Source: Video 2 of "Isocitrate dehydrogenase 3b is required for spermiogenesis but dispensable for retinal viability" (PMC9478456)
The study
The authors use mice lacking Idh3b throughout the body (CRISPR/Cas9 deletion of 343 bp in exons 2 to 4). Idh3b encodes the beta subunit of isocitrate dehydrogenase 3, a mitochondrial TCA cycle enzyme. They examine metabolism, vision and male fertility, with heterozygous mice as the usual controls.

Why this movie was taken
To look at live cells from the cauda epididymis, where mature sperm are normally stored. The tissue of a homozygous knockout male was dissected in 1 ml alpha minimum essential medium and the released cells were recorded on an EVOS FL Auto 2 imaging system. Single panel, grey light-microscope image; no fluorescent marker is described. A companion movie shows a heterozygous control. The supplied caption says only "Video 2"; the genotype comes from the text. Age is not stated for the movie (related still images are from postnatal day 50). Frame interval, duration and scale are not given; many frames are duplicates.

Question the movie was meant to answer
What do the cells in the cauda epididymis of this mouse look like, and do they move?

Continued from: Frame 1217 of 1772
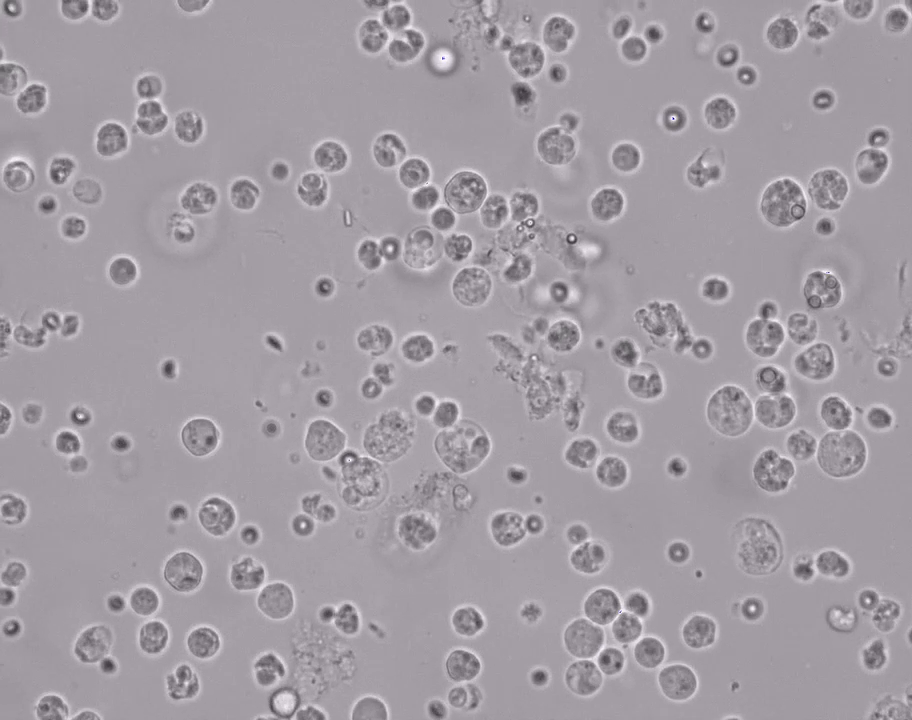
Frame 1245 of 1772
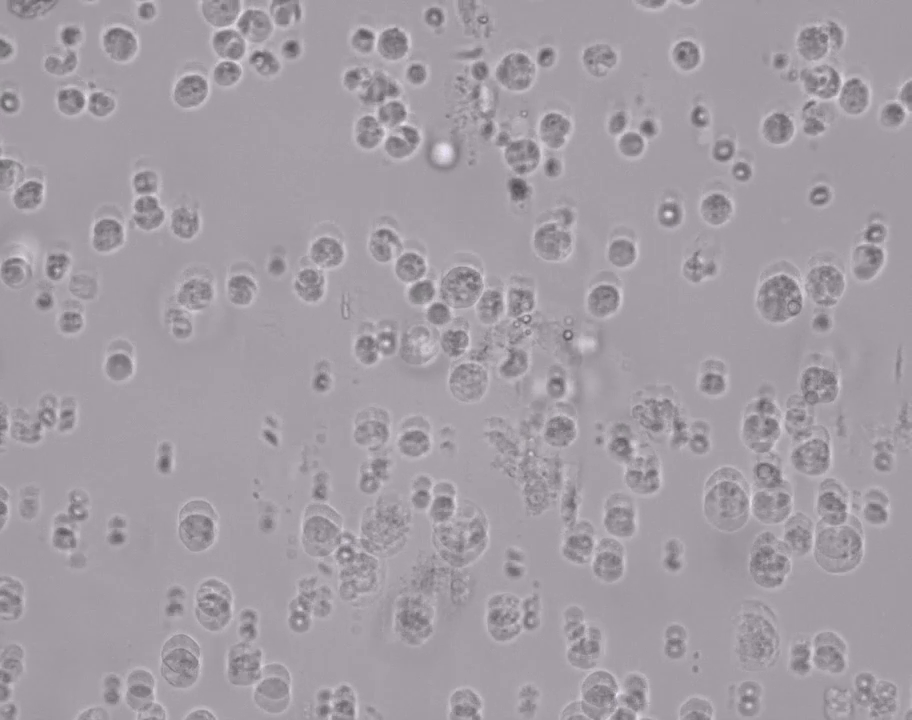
The released cells still show no movement of their own. While the dish is at rest, the wavy free thread keeps its curve, and so does the curled extension on the ragged body. That weakens the idea that either is a working flagellum, though the pause is short and may include duplicate frames. The operator then moves the dish and every cell shifts together. The paired outlines are motion blur rather than division, and the loss of the thread and some inclusions from view is not lysis.

The newly exposed strip holds more round and lobed cells, some touching in small groups, and no clear flagellum, although blur could hide one. Immotile cells can still reach the cauda: in normal males, fluid flow and contraction of the duct wall carry even sperm there, before they swim. Germ cells shed early from the testis would probably travel the same way, so finding them here does not imply they ever could swim.

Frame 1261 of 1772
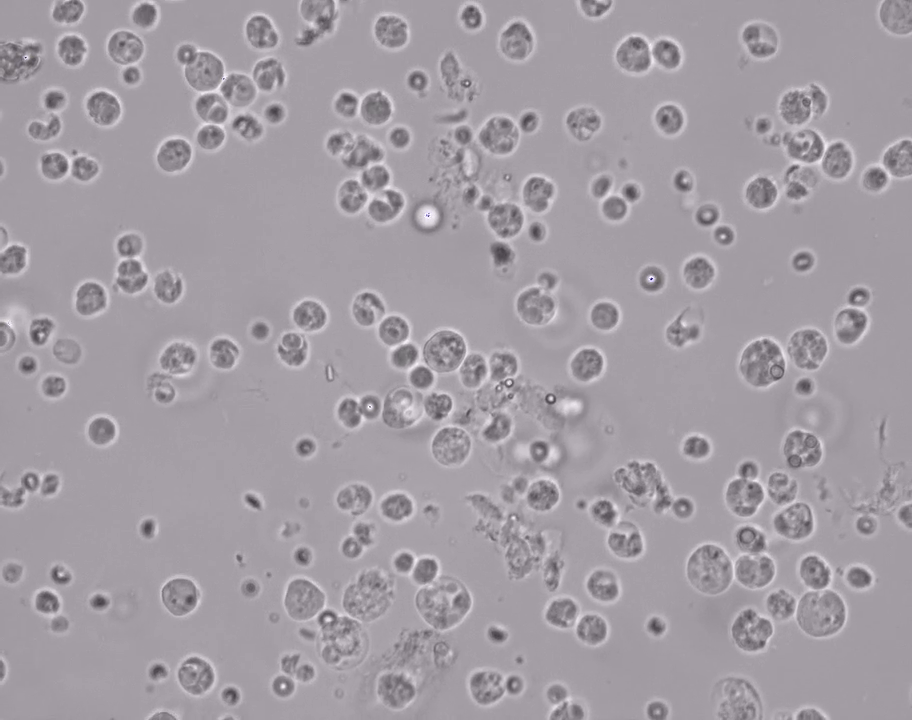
The released cells remain passive: as the dish slows, they all shift together and come back into focus with their spacing and compartments preserved. The doubled outlines have again resolved into single cells, so none was dividing. One large cell now clearly holds two dark-rimmed inclusions; focus probably revealed them rather than new material forming.

The sharper view shows more variety among the thin structures. A slender, pointed body, longer than a presumed red cell is wide, lies near a tangle of fine threads. It could be the condensed head of an elongated spermatid, which would mean some germ cells got past the round stage, but it has no resolvable tail or clear hook, and debris would fit too. The threads could be broken flagella or material from lysed cells. Another ragged cell carries a stiff, pointed spur, possibly a stunted flagellum or torn membrane. None of these visibly beats, although the dish is still creeping, so this brief view tests motility poorly.

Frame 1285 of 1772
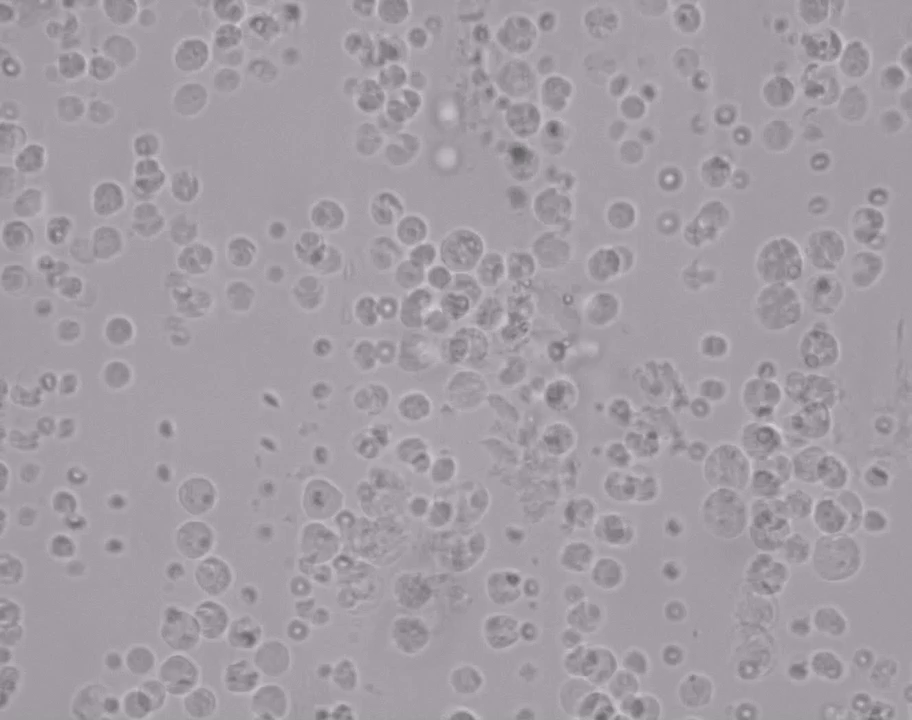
The released cells stay passive through a true pause, which gives the motility test that the last note's creeping dish could not. Once the dish settles, round cells, vacuolated cells and loose debris all hold their places and outlines. The slender pointed body keeps its position and angle beside the tangle of threads, which do not bend. If it is a condensed spermatid head, nothing attached to it is beating. Near the clustered round cells, a short clear rod with a hair-thin line trailing from it is equally still, and could be a flagellar fragment or debris. Duplicate frames may shorten the real pause, so slow crawling by leukocytes remains untested.

The dish then moves again. Doubled cells, overlapping groups and fading vacuoles are motion blur, not division, clumping or lysis. The strip entering view adds more round cells and no recognisable flagellum, though blur could hide a thin one.

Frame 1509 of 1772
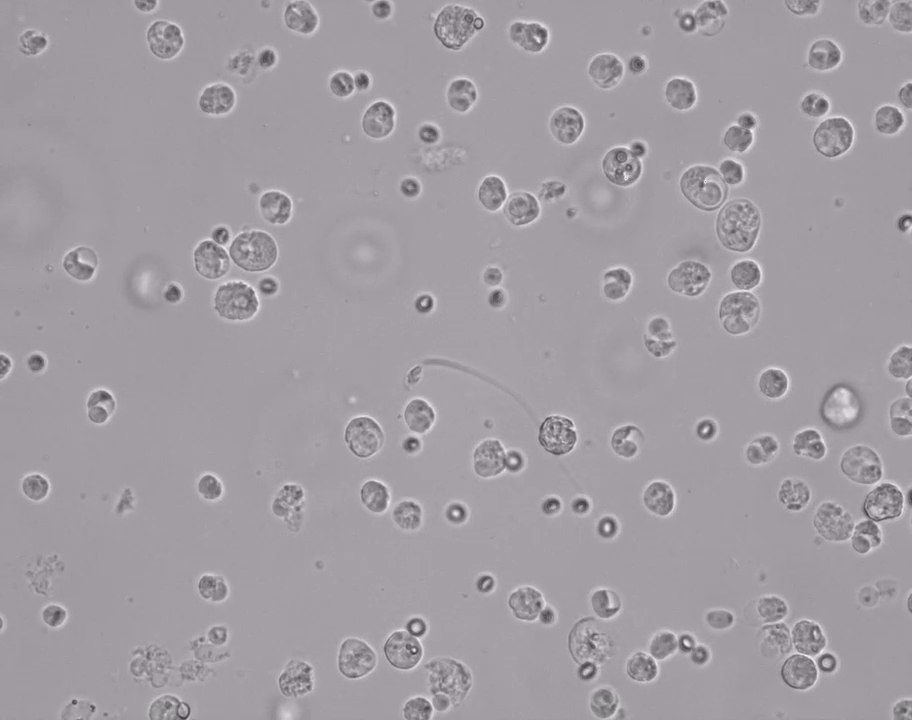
The dish movement exposes two long flagellum-like structures, so the defect does not block tail assembly in every cell. The first is a nearly straight filament lying against two round cells. Scaled to the presumed red cells it is about 50 µm long, thicker at one blunt end and tapering toward the other, and no head is visible at the blunt end. It is probably a sperm tail detached from its head, although a strand of lysed material cannot be excluded; mice with faulty head-tail coupling produce such headless tails (PMC5634783). It keeps its line through repeated pauses in the dish movement.

The second structure belongs to the most sperm-like cell so far, with a small, narrow head and a long, curved tail that thins outward. The visible tail is roughly 65 µm, including a faint stretch beyond a round cell it meets, so still short of normal unless its end is hidden. The head looks bent back at the neck, with no clear hook.

This cell does not swim. Across repeated sharp views its tail keeps the same arc and its head the same spacing from neighbours. Contact with the round cell could restrain the tail, but would not explain stillness near the head.

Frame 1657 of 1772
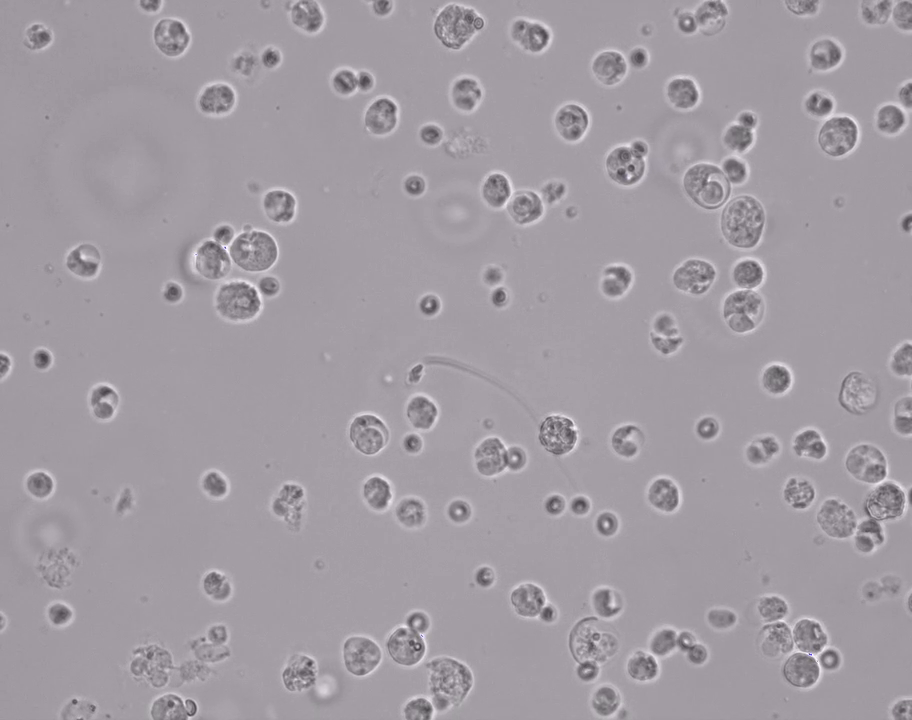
The most sperm-like cell still does not swim or beat. Its long tail holds the same arc while the dish stays at rest, and its head keeps its place. Loose cells nearby shift slightly together, and cells suspended higher in the medium drift faster the same way, so slow flow is present. The tailed cell and the round cell it touches do not follow, so both are probably stuck to the dish. Because even the tail is not deflected, it may be held along much of its length or be unusually stiff. Adhesion therefore offers a stronger alternative to a defective axoneme, energy failure or death than the last note allowed.

One large blurred cell becomes a granular cell in focus as it drifts, probably by settling, though focus also changes slightly. Several loose round cells turn, one bringing its large compartment into fuller view. None visibly crawls, divides or ruptures.

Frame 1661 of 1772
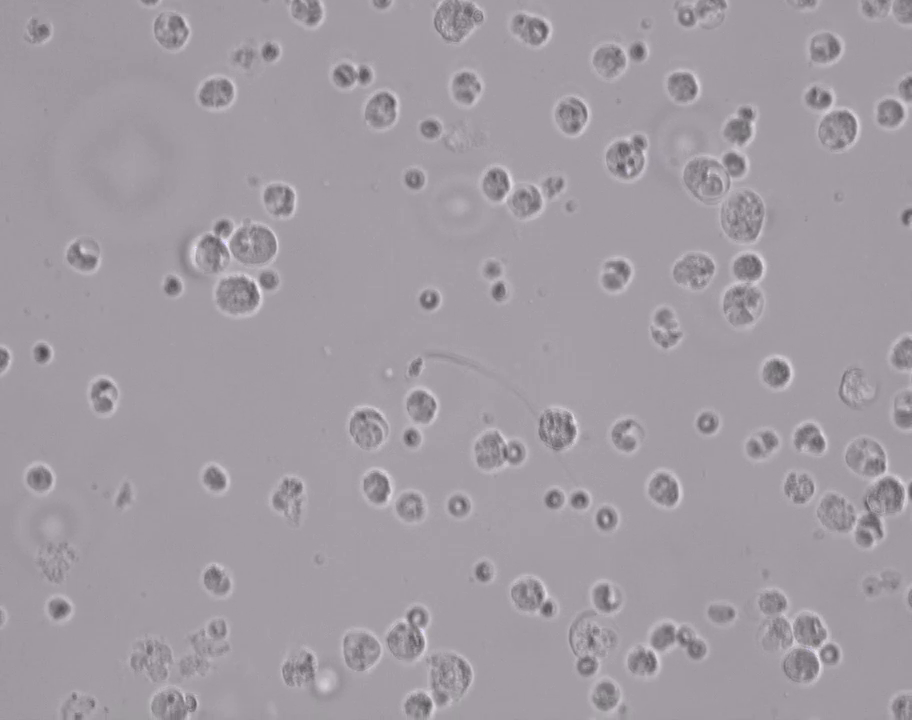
The cells have not moved themselves: the operator has begun shifting the dish again. Round cells, small dense cells and the blurred ones suspended above them all shift together by a fraction of a cell width. The most sperm-like cell moves with them, its head and the round cell it meets keeping their spacing and its tail the same arc, so there is still no beat. Because the medium moves with the dish, this step does not test whether the tail is stiff or stuck down, and the interval is too short to add much to the case for immobility.

Vacuoles and inclusions look softer through motion blur, not because they have emptied or lysed. One large cell still encloses a rounded body within a clear compartment, its granular contents pushed aside. That could be a phagocyte holding an engulfed cell or residual body, or a degenerating germ cell with a large vacuole; a still compartment cannot separate them.

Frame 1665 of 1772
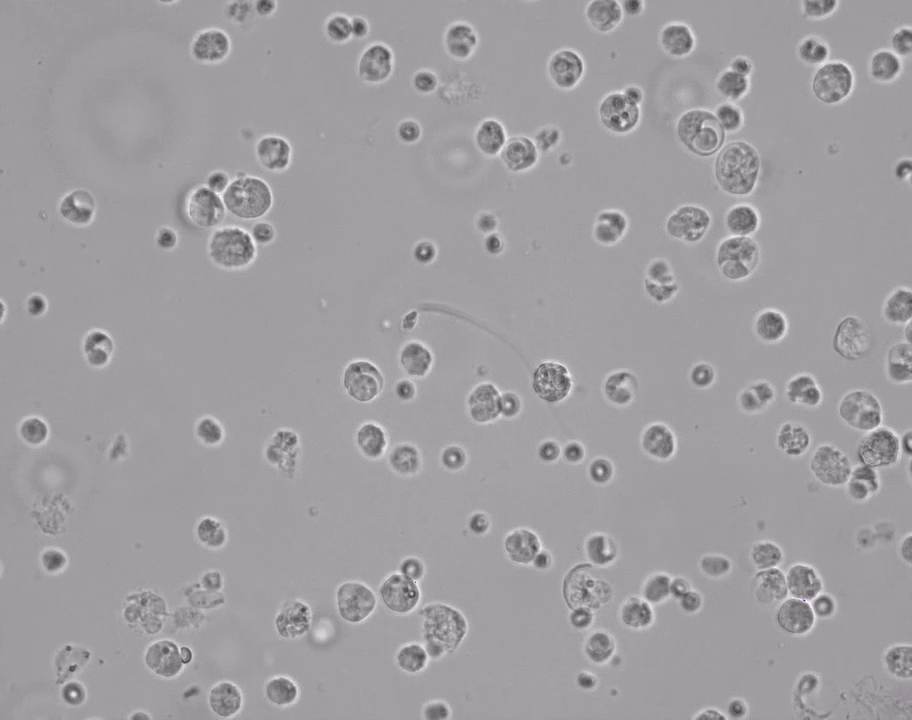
The released cells still show no movement of their own: the operator shifts the dish, and the population moves together, then returns to sharp focus. The most sperm-like cell keeps its bent neck and the same tail arc, adding only a brief further sign that its flagellum is not beating. Its narrow head shows no clear hook even in this sharper view, consistent with abnormal head shaping, though its orientation could hide a hook.

The newly exposed edge holds a curled, thread-like structure with a small rounded end, beside a mat of fine threads and granules. It could be a coiled flagellum, since sperm tails can coil when the axoneme is defective or the membrane swells, but a curled strip of membrane from lysed cells would look similar. It holds its curl, too briefly to test for beating.

The large cell's enclosed body and pushed-aside contents look crisper because focus improved, with no sign of new engulfment or vacuole growth.

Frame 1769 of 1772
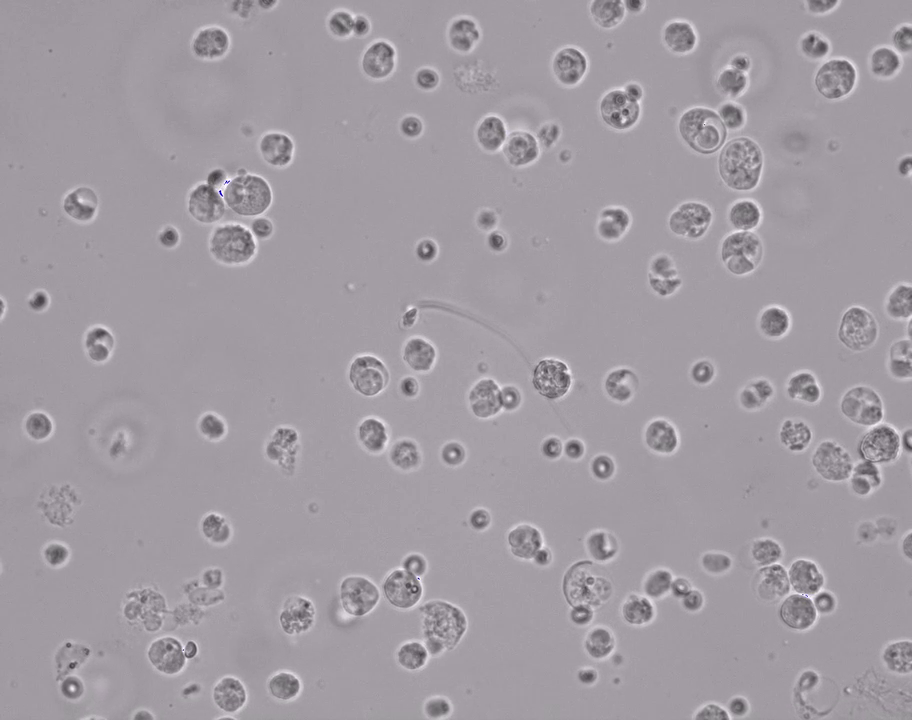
The cells end the recording as they began, with none moving under its own power. The dish is essentially at rest, and this is a fair motility test: the most sperm-like cell keeps its bent neck, tail arc and faint outer stretch. Loose round cells creep past it by a fraction of a cell width, and suspended, blurred cells drift several times farther the same way, one passing over a piece of settled debris. The tailed cell and the round cell it meets again do not follow, supporting adhesion. Drift and turning, not crawling, explain the loose cells' motion, including one near the clustered cells that shows its compartments more clearly.

The curled structure beside the fibrous mat keeps its size and shape; its thin outer loop only becomes easier to see. It could be a coiled flagellum or the membrane of a lysed or vacuolated cell, and it shows no beat.

The sampled cauda cells are thus mostly round, with rare, abnormal-looking tailed cells that never visibly swim. The movie cannot say whether failed tail assembly, energy shortage or death immobilised them.

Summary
In a normal male, spermatids condense their nuclei, build flagella and shed cytoplasm before the epididymis matures and stores them as sperm. In this knockout, the cauda releases mostly round, granular or compartmented cells, probably germ cells shed early, with small dense cells (many probably red blood cells) and remains of lysed cells. Leukocytes and epididymal cells cannot be excluded.

Real times are unknown. In frames 1–641, a misshapen tailed cell drifts tail first with slow flow, its shaft straight. From about frame 643, intermittent dish movements expose new areas with similar cells. A second, thin-tailed cell, first sharp near frame 859, lies still through the pause between about frames 967 and 1096. Around frames 1339–1435 a long, apparently headless tail lies still beside two round cells. By frame 1432 the most sperm-like cell has appeared, with a narrow head, bent neck and long curved tail. It keeps that arc to frame 1769 while loose cells drift past, so it is probably stuck. Cells drift, turn and settle, but none visibly swims, crawls, divides or ruptures.

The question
The cauda cells are mostly round, with at least three clearly tailed, abnormal-looking cells and one probable detached tail, and none visibly moves itself. The heterozygous control movie shows the opposite: long-tailed sperm that bend and swim within a few frames, without a comparable population of round cells. For the sampled fields, the movie answers appearance and swimming clearly. The best evidence is frames 1–641, 967–1096, 1501–1657 and 1675–1769, where tails keep their shape at rest; frames such as 877 and 1285 are blurred by dish movement and test little.

Overall the answer is partial. Thin tails may be missed, and slow crawling is untested. One knockout and one control movie cannot by themselves show that IDH3B loss is responsible, nor whether failed tail assembly, energy shortage, death or adhesion explains the stillness. A similar picture, with debris in the cauda and a few malformed, immotile sperm, occurs in mice lacking the axonemal protein SPAG17 (PMC5979577), so it is not specific to a metabolic defect.

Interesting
1. Some germ cells apparently get well past the round stage. The cell in frame 1769 has roughly 65 µm of visible tail, scaled to presumed red cells, and a head bent at the neck; the filament in frame 1348 looks like a tail without a head. Together these could mean incomplete arrest plus faulty head–tail coupling; I am fairly confident the first is a spermatid or sperm, but unsure of the neck defect, and rough handling could also detach a head. Staining acrosome, DNA and axoneme, with electron microscopy and counts against controls, would test this; viability dye and ATP measurements would address immobility.

2. Large cells hold several dense patches or compartments (frame 1217). Opened cytoplasmic bridges may have merged spermatids, or cells may be vacuolating; confidence is low. Stain DNA, the bridge protein TEX14 and cleaved caspase-3, in testis too.

3. A large cell encloses a rounded body (frame 1769), possibly a phagocyte clearing shed germ cells; confidence is low, because a vacuolated germ cell could look similar. Stain CD45, F4/80 and the germ-cell marker DDX4, with three-dimensional imaging.

